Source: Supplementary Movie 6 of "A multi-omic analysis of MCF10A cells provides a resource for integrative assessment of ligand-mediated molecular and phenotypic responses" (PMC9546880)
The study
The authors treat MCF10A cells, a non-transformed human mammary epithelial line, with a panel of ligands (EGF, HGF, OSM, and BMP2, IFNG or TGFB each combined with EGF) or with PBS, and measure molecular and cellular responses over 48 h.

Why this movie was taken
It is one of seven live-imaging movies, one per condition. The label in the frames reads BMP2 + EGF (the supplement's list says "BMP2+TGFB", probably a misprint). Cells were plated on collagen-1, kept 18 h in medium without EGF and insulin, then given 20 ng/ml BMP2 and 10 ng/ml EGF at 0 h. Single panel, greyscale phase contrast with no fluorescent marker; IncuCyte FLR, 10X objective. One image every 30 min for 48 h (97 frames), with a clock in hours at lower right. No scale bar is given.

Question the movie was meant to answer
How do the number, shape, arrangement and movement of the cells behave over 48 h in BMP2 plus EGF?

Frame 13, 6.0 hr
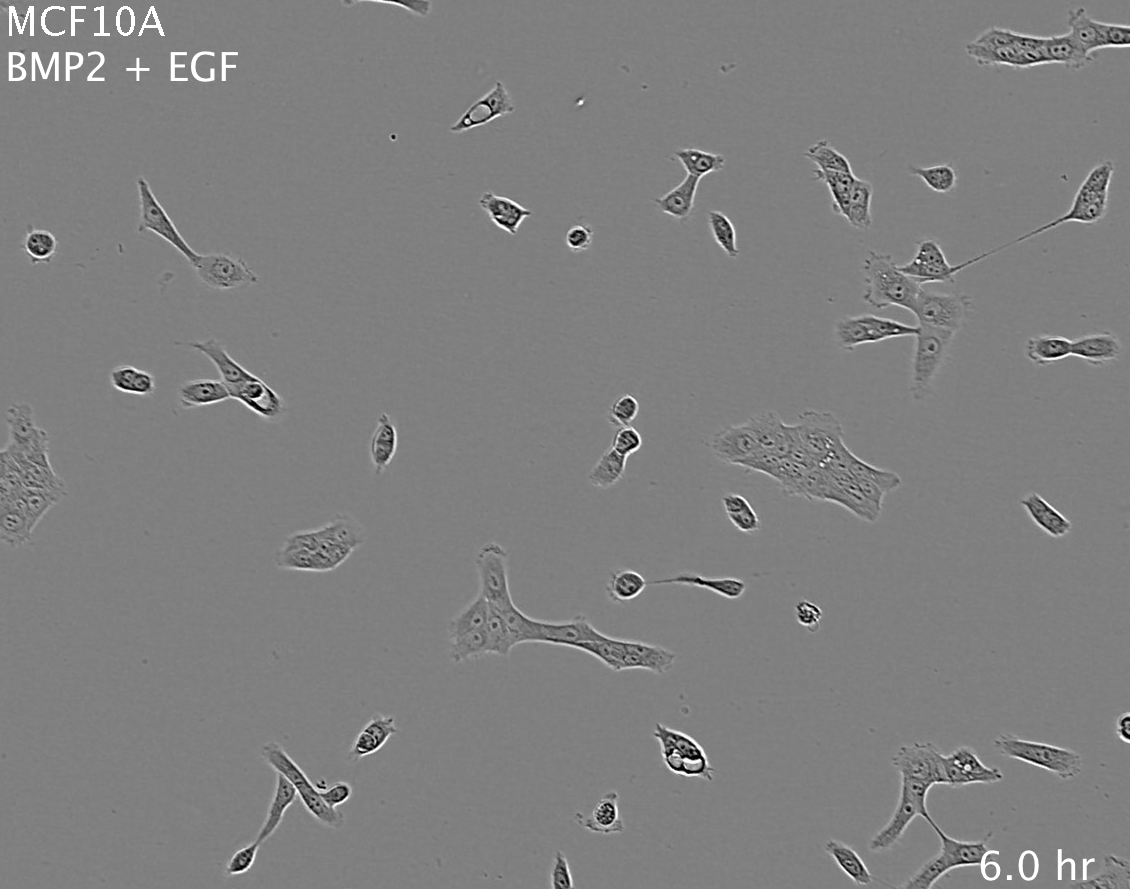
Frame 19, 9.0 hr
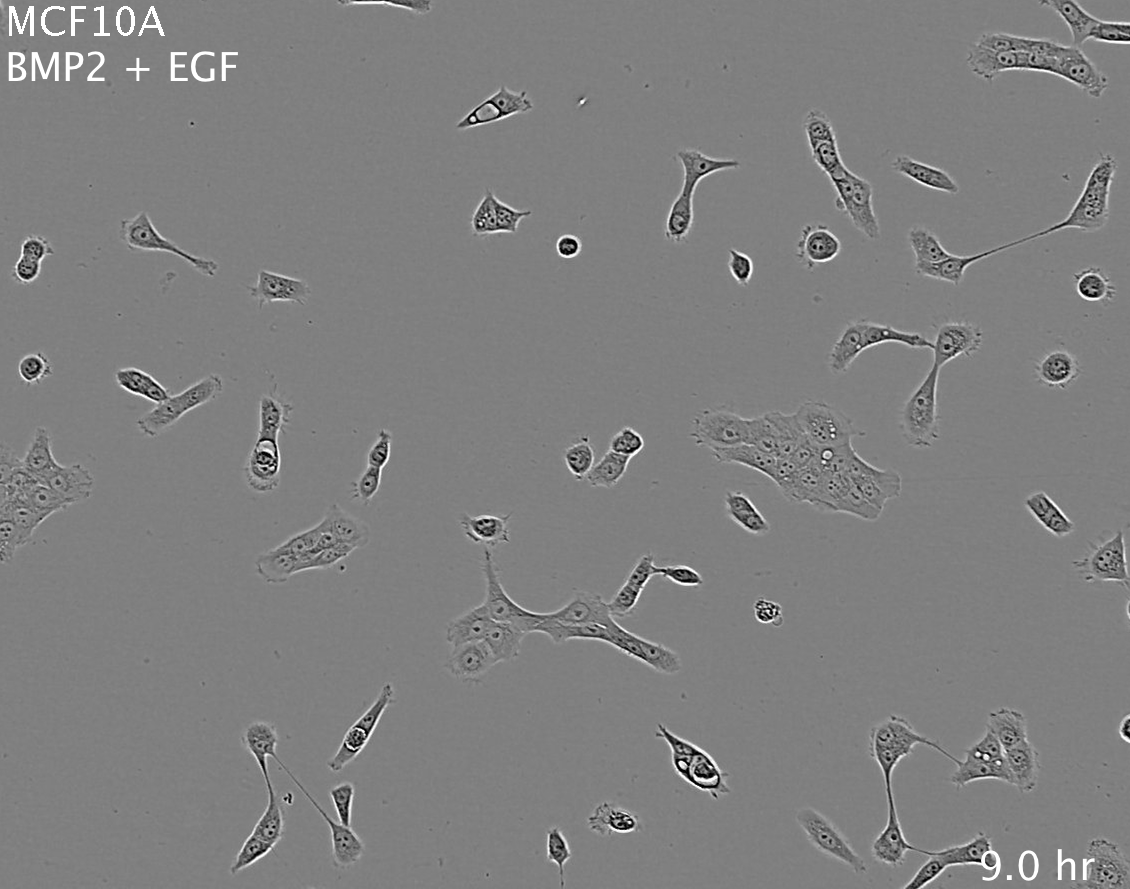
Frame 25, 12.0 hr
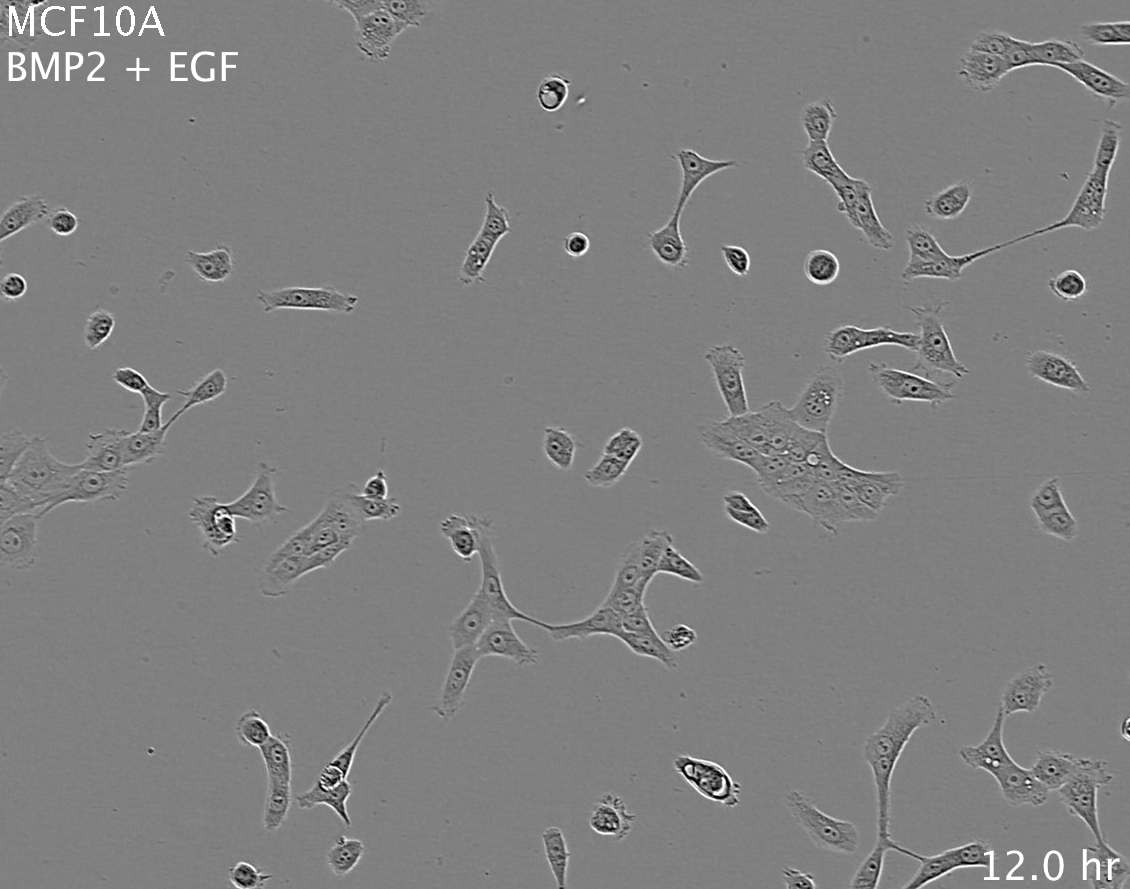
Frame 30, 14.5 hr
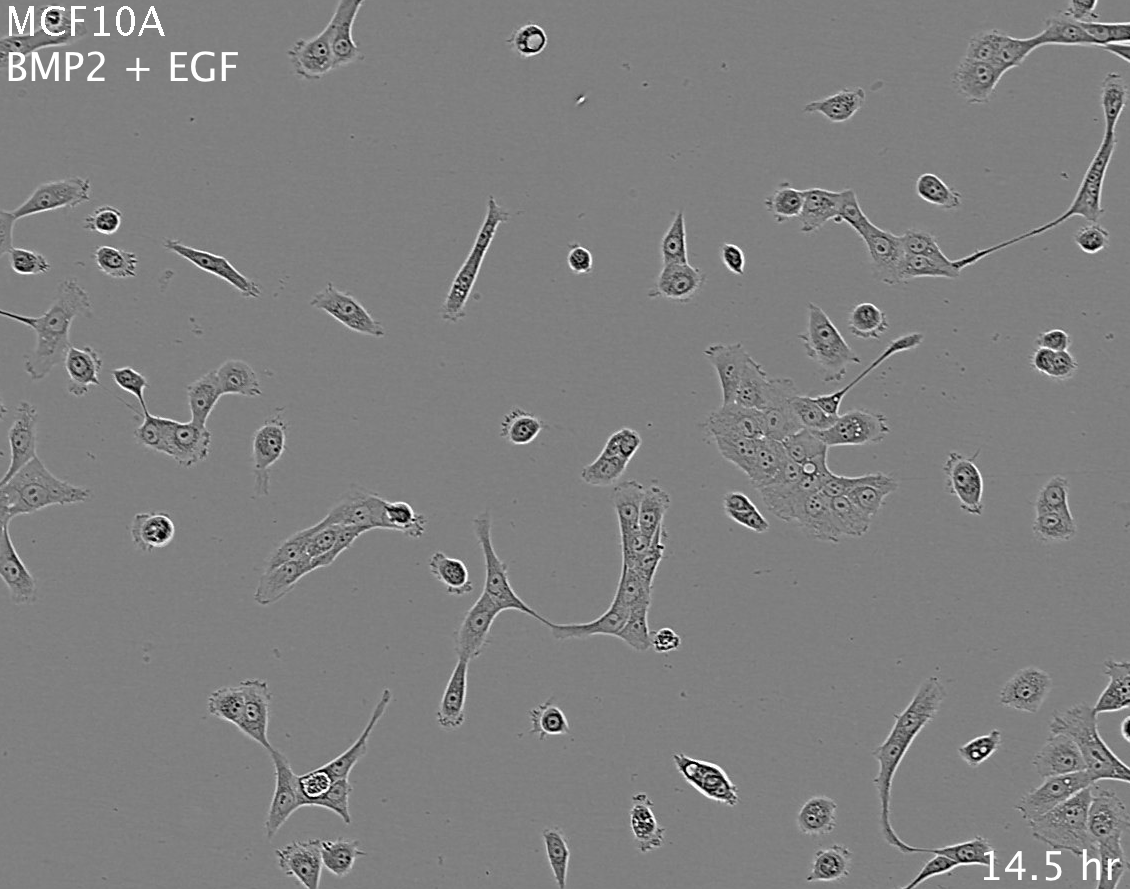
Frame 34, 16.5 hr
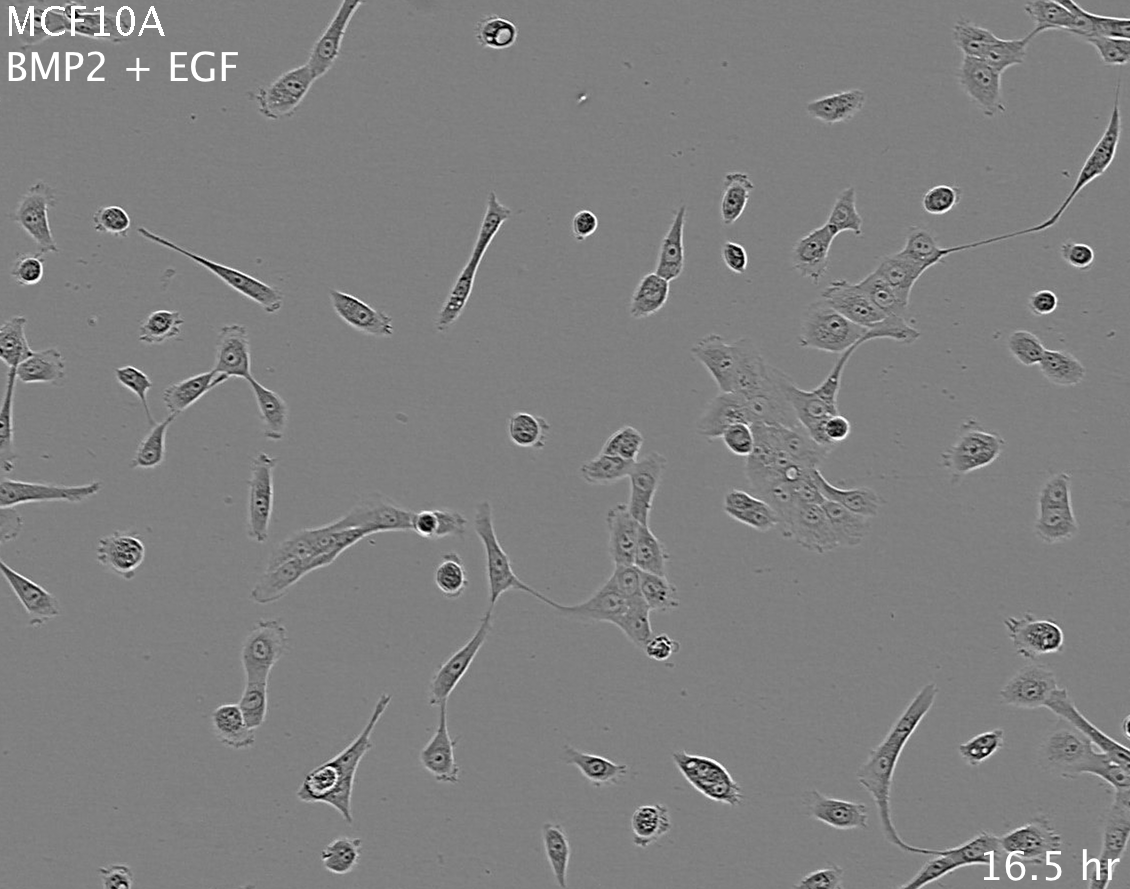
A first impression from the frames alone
One intercellular tether lasts about 24 h while comparable threads fail within hours. Frames: two cells of an existing column are drawn apart at about 3-4 h, leaving a thin straight thread that lasts until about 28 h, when the cell closes on the chain. It survives partner changes and a division of the chain's end cell. The broad starting neck and lack of a visible division make an unfinished cytokinetic bridge less likely. Inference: a reinforced cadherin-actin contact, or a tube-like membrane continuity, can withstand traction that breaks other contacts.

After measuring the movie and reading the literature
A cell's leash to neighbours lasts a day
In one case filmed every half hour, a breast cell stayed joined to neighbours by a thin thread for about 24 hours, the far end apparently passing from one neighbour to another, until the cell slid along it and rejoined them; such leashes are already described in breast cells.

Untested here: what the thread is made of, who owns it, and whether it broke and re-formed between images. What follows is one thread in one movie.

At the start, a spindle-shaped cell at upper right is joined by a broad waist to two cells below it. Between 1 and 4 h the middle cell crawls left and the waist is drawn into a thin thread. The thread is visible in every image from 3 h to 27.5 h. A contrast measurement along its central part finds no clear break in frames 7-55, and does register the loss of a sister thread between frames 9 and 10. Against this, frame 15 is at the noise level and frames 13-17 are faint, and an earlier version of the test, using the whole route, gave near-zero points in four frames. The day-long life is well supported but not proven.

Two details of the first account change. The far end does not stay with the cell from which it was drawn: at about 5.5 h it lies at the border with a newly arrived rounded doublet, and when the middle cell walks away the thread remains on the newcomers. This is one event, and the cells overlap as it happens. And the dividing cell at 20 h is one that had just docked on the chain; the thread is on the non-dividing cell below it.

The handover argues against an unfinished division bridge or a tube open to the original partner. Bends that hold their place suggest spots stuck to the substrate. At 25-27 h the cell's opposite tail lets go, and the cell body slides down the thread to the chain. Later the same cell leaves another tail for about 10 h. I infer a stretched process of this slow cell, held at its tip by a cell-cell contact. That favours the contact half of the first reader's suggestion over the tube half; cadherin and actin cannot be seen.

Six other threads or tails followed by eye lasted from under 1 h to about 11 h, so lifetimes are graded. Threads were confirmed in 2 of 5 other movies, a day-long one in none; nothing ties it to BMP2.

The parts of the source paper examined do not mention threads. The kind is known: 4T1 mammary cells make tethers that belong to one cell, attach by E-cadherin and often end in return, and MCF10A cells make them when E-cadherin is partly disabled. What remains new is one day-long case with one change of partner. Filming at 1-2 min with two-colour membrane labels and E-cadherin would test it.

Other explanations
Purely substrate-anchored retraction fibre that neighbours overgrow (about 15%): for, the lasting bends and the later tail; against, the far tip moves with the chain cell's edge (hand-placed ends, about (945,231) at frame 40 to (942,203) at frame 50).
Tunnelling nanotube or open cytoplasmic continuity (about 8%): for, it forms by cells pulling apart; against, the apparent change of partner, bends as if stuck to the substrate, and uptake by a whole cell body. Cargo transfer untested. Reported average nanotube lifetimes are a few to tens of minutes (PMC9551289).
Unfinished cytokinetic bridge (about 3%): for, division before 0 h was not filmed; against, the broad starting neck, no visible midbody, and the handover.
Several successive threads (about 4%): no break in the sampled frames, but least secure in frames 13-17.

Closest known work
Nearest: PMC5862898 (opened in part). 4T1 mammary carcinoma cells are joined by thin membrane tethers, about 20 to over 100 um long, formed when a cell pulls away from a neighbour. Each tether originates in one cell and attaches to the other through E-cadherin; of over 100 followed, about 50% completed a departure-return cycle. MCF10A cells form such tethers when E-cadherin function is partly blocked with EGTA. Same: origin, return of the cell along the thread, breast epithelium. Left as new: one tether of about 24 h in MCF10A given BMP2+EGF without EGTA, with one apparent change of partner; I saw neither in the passages read, but did not see its Fig. 2A dwell times or its movies.
PMC9551289 (opened): HEK293 nanotubes, cadherin at the tip, more stable when drawn out slowly; much shorter lives.
PMC7809201 (opened): nanotube-like projections of MDA-MB-231 cells towards MCF10A cells; a different structure.
PMC11473597 and PMC9786993 (not opened; abstracts): retraction fibres and migrasomes.

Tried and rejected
Two automatic thread detectors linked over time in six movies: they find the tether but fragment it and are confounded by spindle cells (for example main (368,720)), probably by lines inside cell sheets, and by a static scratch-like mark in HGF; lifetimes were therefore taken by eye. Whole-route contrast was replaced by the central part with a broken-thread control. Shifted control routes had mean contrast up to 61, because routes were drawn onto the tether or cells, so they do not serve as a blank. No conversion to micrometres: no scale is given. No test of a BMP2 effect was possible with one such thread.

